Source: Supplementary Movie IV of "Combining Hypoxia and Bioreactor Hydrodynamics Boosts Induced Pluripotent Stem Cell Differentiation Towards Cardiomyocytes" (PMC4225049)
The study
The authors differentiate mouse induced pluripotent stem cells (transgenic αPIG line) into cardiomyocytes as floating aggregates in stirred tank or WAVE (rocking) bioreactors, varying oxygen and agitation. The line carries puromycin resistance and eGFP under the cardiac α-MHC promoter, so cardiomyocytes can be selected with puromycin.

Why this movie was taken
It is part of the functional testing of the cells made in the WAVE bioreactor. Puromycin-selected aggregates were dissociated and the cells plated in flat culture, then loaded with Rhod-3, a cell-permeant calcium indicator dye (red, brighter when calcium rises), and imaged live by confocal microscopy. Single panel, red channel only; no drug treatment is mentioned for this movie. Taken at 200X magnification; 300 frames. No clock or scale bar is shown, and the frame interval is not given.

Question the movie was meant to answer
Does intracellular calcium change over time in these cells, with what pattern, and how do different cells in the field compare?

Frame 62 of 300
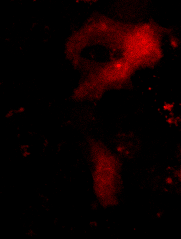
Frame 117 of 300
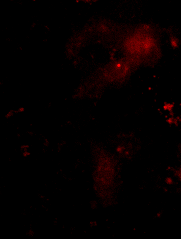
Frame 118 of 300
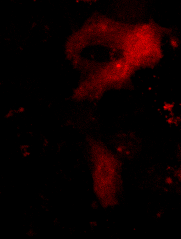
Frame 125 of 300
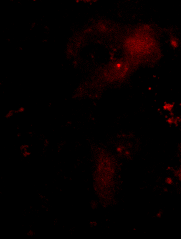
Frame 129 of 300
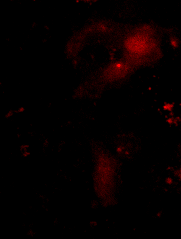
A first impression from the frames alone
Local calcium flashes come about when the next beat was due, but the beat arrives late, as if ignition failed or stalled. Frames and notes: beats near 77, 86 and 94 are about 8.7 frames apart, after earlier intervals of about 7.5. Patches flash at 84 and 92, and the kymograph shows both as short bright marks ahead of the full-height beat bands. Counting about 7.5 frames from each preceding beat puts the expected beats close to these flashes. The flash at 92 partly fades at 93 before the general upstroke at 94. Established: in immature cardiomyocytes, late-diastolic sarcoplasmic release can drive inward sodium-calcium exchange current and help depolarisation. Inference: the local calcium clock may have ticked on time without bringing the membrane to threshold at once, making a subthreshold pacing attempt visible. Alternatively, the longer diastole simply gave a fuller store time to leak, so the flash would be a result of the delay and not a failed trigger. Two events cannot separate these.

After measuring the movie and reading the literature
Local calcium flashes before beats, not failed beats
Small patches of a beating heart muscle cell mass flash with calcium late in the pause before 13 of 39 beats, and although the two strongest flashes fall in the two longest pauses, most flashes are not followed by late beats and most other long pauses have none, so a failed attempt to start a beat is not needed to explain them.

What cannot be tested comes first. There is no voltage, no blocker and only 39 intervals, so the cause of the flashes, and whether any was a failed attempt to start a beat, is untested.

The cells beat about once every 7.6 frames with nearly identical calcium transients, so each diastolic frame can be compared with others at the same time after a beat. Both reported flashes (2 of 2) are real. A patch at the outer side of the broad end doubles in brightness in frame 84, starting in 83, and a similar one brightens in 92. The two intervals are the longest of 39, and the flashes do fall where the earlier rhythm predicted the beats. After the frame-84 flash the patch had a blunted transient in the next beat, as expected if a local store had just released; after the frame-92 flash it did not.

The failed-ignition reading rests on those two intervals. Over the whole movie, local flashes occur in 13 of 39 intervals, at spots that are reused, with 20 bright against 2 dark detections. They are confined to later diastole: 0 of 45 frames early, 7 of 16 at 7-7.5 frames after onset. Flash and no-flash intervals do not differ in length (p 0.24), 7 of the 10 longest have no flash, and beats following a first flash come no later than beats from matched flash-free frames (+0.02 frame, p 0.85). Four detection thresholds agree.

Evidence the other way: the two named flashes are the largest in the movie, and their beats came 0.6-0.8 frame later than matched diastole. That fits a stalled trigger, but also a long pause giving a fuller store time to leak, the reader's own alternative. I had seen flash size rise with interval length; that depends on threshold (rho 0.87, 0.67, 0.21 for n=10, 13, 20) and is withdrawn as support. A trigger role is equally unproven: the hot spot leads the upstroke in frames 8 and 117 but not in 125, 133 or 193.

The source paper shows whole-cell transients only; Fig. 6 is fixed staining. The one other movie opened has no calcium dye. The nearest paper, PMC8063038, describes missed ignitions after failed escalation of local releases in guinea-pig nodal cells, with voltage. PMC3567046 describes sparks repeating at fixed sites in human iPSC cardiomyocytes. What is left is another example of a known kind of event, in one field.

Conclusion: observation confirmed; failed ignition not supported; late-diastolic local release is the simplest account, with mechanism inferred. Frame 233 duplicates frame 15 and does not affect this.

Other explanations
A. Failed/stalled ignition (first reader), ~12% for the two named events. For: 2 of 2 came at the predicted beat time and their beats came 0.6-0.8 frame later than in matched flash-free diastole; precedent in nodal cells (PMC8063038). Against: taken over 13 flash intervals there is no delay (p 0.85); in 8 of the 11 other flash intervals the beat came at or before the matched time after the first flash (slightly late for 7, 66 and 288); 7 of the 10 longest intervals have no flash; the frame-84 flash runs into its beat within 0.3 frame; no voltage. B. Flash triggers or advances the beat, ~10%. For: site A leads the early upstroke in frames 8 and 117 (0.17 versus 0.11-0.13; 0.26 versus 0.09-0.14); early beats after 192 (0.64 versus 1.39) and 250 (0.16 versus 0.68). Against: no such lead in 125, 133, 193; mean shift of largest flashes -0.13 frame, p 0.28. C. Artefact, <3%: 20 to 2 sign asymmetry, tiny shifts, spinning disk, no duplicate at these frames. D. Signal from a small overlying cell or process, ~5%: borders unclear, not tested.

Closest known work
Nearest: PMC8063038 (passages opened): in dormant guinea-pig sinoatrial cells during cAMP activation, missed action potential ignitions follow failed escalation of local calcium releases, with voltage. Same: the proposed idea. Differs: nodal cells, drug, missed rather than delayed beats, voltage recorded. PMC3567046 (passages opened): human iPSC cardiomyocytes have stochastic sparks repeating at the same sites. Same: reusable sites. Differs: human cells, no beat-timing analysis. PMC3695077 (passages opened): rabbit nodal cells, later releases larger and longer, release timing predicts cycle length. Same: late-diastolic release in beating cells. Differs: about 13 releases per cycle; we see no link to cycle length. PMC5612473 (passages opened): guinea-pig nodal cells, average release period tracks cycle length across cells; differs as above. PMC13466060 (passages opened): states that local releases couple the clocks in human iPSC cardiomyocytes. Left as new: only the same kind of event in one field of mouse iPSC cardiomyocytes, with a beat-by-beat test that finds no delay. PMC4062511 and PMC6042741 seen in search only.

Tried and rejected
First detector matched on whole-cell intensity: many upstroke-contaminated hits and 35 dark spots. Second matched on time since beat but with references only on one side at its early edge; its two early spots were filtered by me in a check and are resolved in a check. Claim that flash size grows with time or interval length: withdrawn, threshold-dependent. Claim that the flash leaves the site refractory: narrowed to 1 of 2 named flashes. Site-A brightness versus interval: rho 0.15, p 0.36. Fixed site-A leadership of the upstroke: rejected. Raster delay: no top-to-bottom progression in the upper mass. Movie III: no calcium signal.

